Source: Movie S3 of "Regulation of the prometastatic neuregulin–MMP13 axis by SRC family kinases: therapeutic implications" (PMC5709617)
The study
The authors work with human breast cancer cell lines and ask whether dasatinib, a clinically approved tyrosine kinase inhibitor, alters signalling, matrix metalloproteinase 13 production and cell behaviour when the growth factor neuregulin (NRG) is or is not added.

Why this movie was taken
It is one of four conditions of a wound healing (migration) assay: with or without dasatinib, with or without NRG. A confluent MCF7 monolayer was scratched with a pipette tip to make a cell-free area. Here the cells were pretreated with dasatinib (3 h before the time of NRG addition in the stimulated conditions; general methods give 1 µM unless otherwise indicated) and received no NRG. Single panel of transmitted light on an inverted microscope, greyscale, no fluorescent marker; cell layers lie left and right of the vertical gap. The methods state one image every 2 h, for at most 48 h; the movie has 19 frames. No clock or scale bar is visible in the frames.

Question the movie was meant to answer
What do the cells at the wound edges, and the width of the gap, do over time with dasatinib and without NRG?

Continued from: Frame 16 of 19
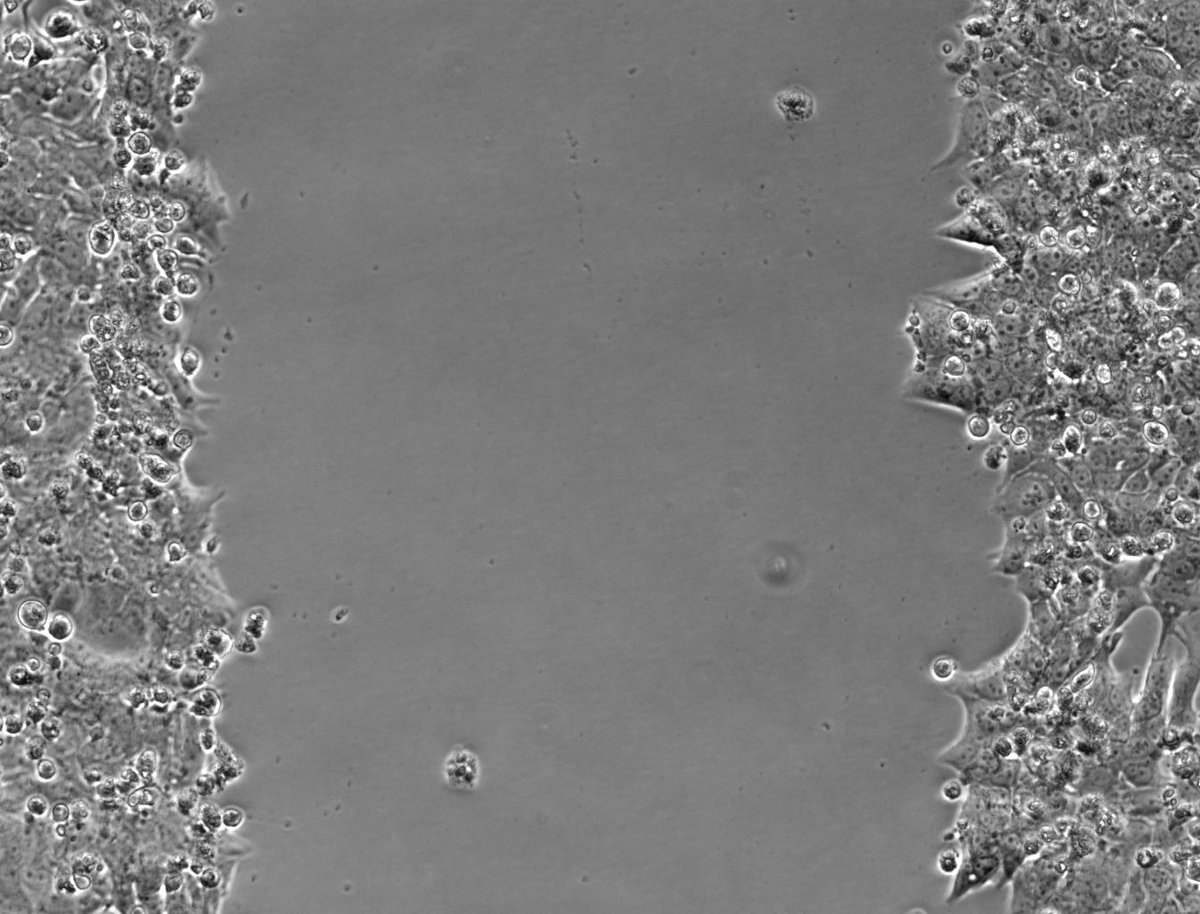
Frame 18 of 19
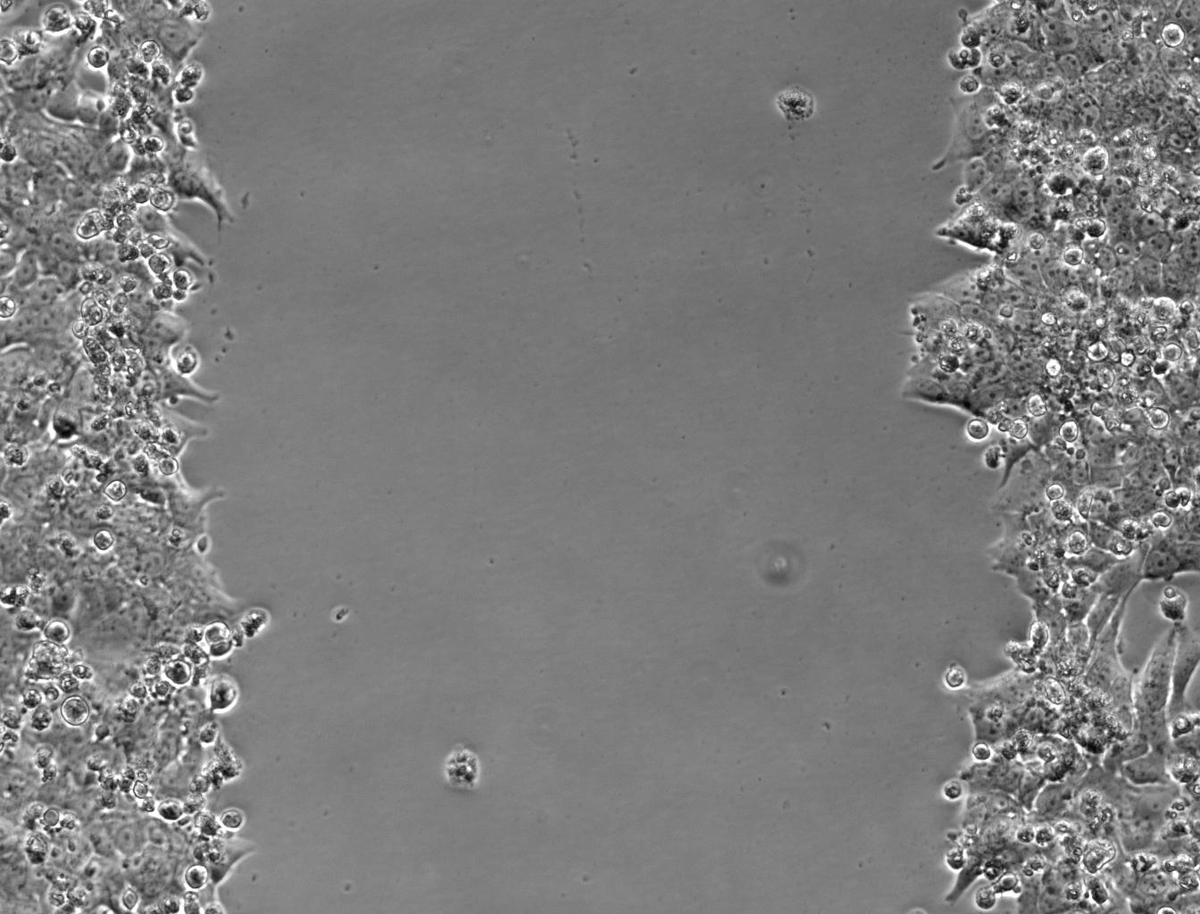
At roughly 34 nominal hours, edge cells are pulling into narrower points rather than advancing, so the gap remains open and is slightly wider in places. On the margin that lost its main spike, a broad, fan-like protrusion shrinks over two steps into a compact cell with a sharp tail, and concave bays deepen between several small points. Contraction is probably outpacing protrusion at the few remaining adhesions.

On the opposite edge, the lobe and hooked spike hold, and the cleft between them has stopped deepening. Farther along, the smooth arc of a deep bay breaks up as blebbed, round bodies appear there in the last step, suggesting cells detaching or dying; a point below that bay also retracts. Deep behind it, a stretched cell spanning the hole loses its far attachment and rounds up on a thin stalk, so tension and adhesion failure also act inside the sheet.

Adhesion loss is now the dominant change. Drug-free, unstimulated sheets at this stage were still closing, without a comparable build-up of round cells, whereas sheets given both dasatinib and neuregulin also filled with them. The rounding therefore follows the drug rather than absent neuregulin or general culture decline.

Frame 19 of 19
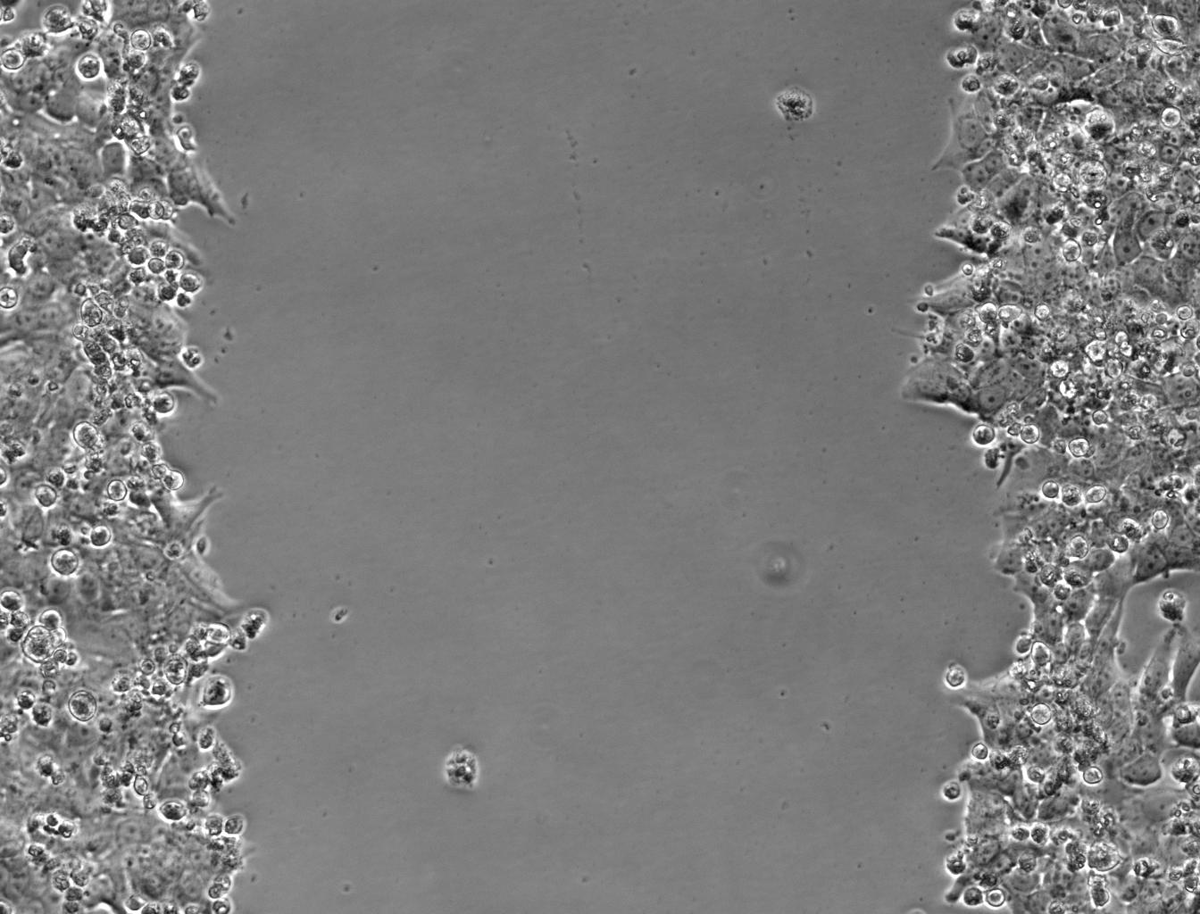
The wound ends unclosed because the edge cells are still losing footholds faster than they gain ground. The large lobe, which had held its outline, now breaks up: its upper front draws back into notches and small points, exposing more of a thin fibre whose outer end stays put. That looks like a retraction fibre still stuck to the dish, so contraction is peeling the edge from remaining adhesions. The lobe's lower tip persists, and the hooked spike keeps its tip but narrows as the cell behind it thins. On the opposite margin, one low point vanishes and a bay deepens beside a rounded cell.

Round, granular cells remain plentiful, and the stalked cell in the internal hole has not respread. I see no clear division in this step.

Over about 36 nominal hours, sheets under dasatinib without neuregulin reshaped and a few early cells probably divided, yet never advanced collectively, and the gap ended about 1% wider. The matched unstimulated wound without drug narrowed by about 35%, and with neuregulin it had nearly closed by 20 h, so the stall follows dasatinib rather than missing neuregulin.

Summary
MCF7 sheets close a gap when edge cells extend lamellipodia, form and release adhesions, and pull followers through cadherin junctions. Here, with Src-family and Abl kinases presumably inhibited and no neuregulin, edge cells reshaped but never began a sustained advance. In other work, 100 nM dasatinib cut Src phosphorylation in MCF7 by more than 75% within 2 h (PMC2713704). All times are nominal, at 2 h per frame.

By 6 h the margins had drawn into points separated by smooth concave borders, which suggests contractile tension held at a few adhesions. The gap narrowed by about 1.5% at most, through 22 h, as small gains offset losses while the bays deepened. Slits inside the sheets opened and closed. Round doublets at 2 h that had gone by 6 h suggest some early divisions; later round pairs are ambiguous, because the partners were too large to be clear daughters.

Round, refractile cells became more numerous from about 16 h. By about 30 h the longest spike had let go. At 34 to 36 h more points narrowed or retracted, the large lobe broke up exposing a thin fibre, and a stretched cell inside one sheet lost its attachment and rounded. Adhesion loss then outweighed spreading, and the gap ended about 1% wider than it began, mainly because the more ragged edge retreated.

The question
With dasatinib and no neuregulin, the wound edges do not migrate collectively. They form local points and lobes, then lose some of them, and the gap stays within about 2% of its original width for 36 h. Frames 1, 4 and 12 show the lack of net closure, and frames 16 and 19 show local retreat.

The matched movies show that this is not just missing growth factor. Over the same number of frames the unstimulated wound without drug narrowed by about 35%, and the neuregulin wound had nearly closed by 20 h. With dasatinib plus neuregulin, the gap narrowed by only about 7%. The stall therefore follows the drug. Each condition is a single field with its own starting width, so variation is unknown, and the movies do not say which kinase matters or how much is lost motility rather than declining cell health.

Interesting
1. Round, refractile cells accumulate in both sheets, with the bright signal they give more than doubling between about 14 and 36 h. It stays flat or falls in the unstimulated drug-free wound and climbs further with dasatinib plus neuregulin, so the rounding follows the drug. Its nature is not clear: death, detachment, mitotic arrest or poor reattachment. Other work found only a slight loss of MCF7 viability after 48 h of dasatinib (PMC2713704), so detachment without death deserves testing. Live caspase and membrane-integrity dyes, phospho-histone H3 and a nuclear reporter would separate these.

2. Border points persist for hours and then fail, as the main spike did by frame 16, while bays hollow between them. I am fairly confident of tension against sparse adhesions, but not of its molecular cause. Paxillin and myosin imaging, traction force measurement, laser cuts or blebbistatin could test it.

3. Deep in one sheet, slits become large holes crossed by stretched cells, and one such cell detaches (frames 12 to 19). Cohesion or substrate adhesion may therefore be weakening away from the wound, though cell loss could open holes too. Holes also open with dasatinib plus neuregulin. My confidence in the cause is moderate to low. E-cadherin and adhesion imaging in unwounded sheets, with and without the drug and after washout, would help.

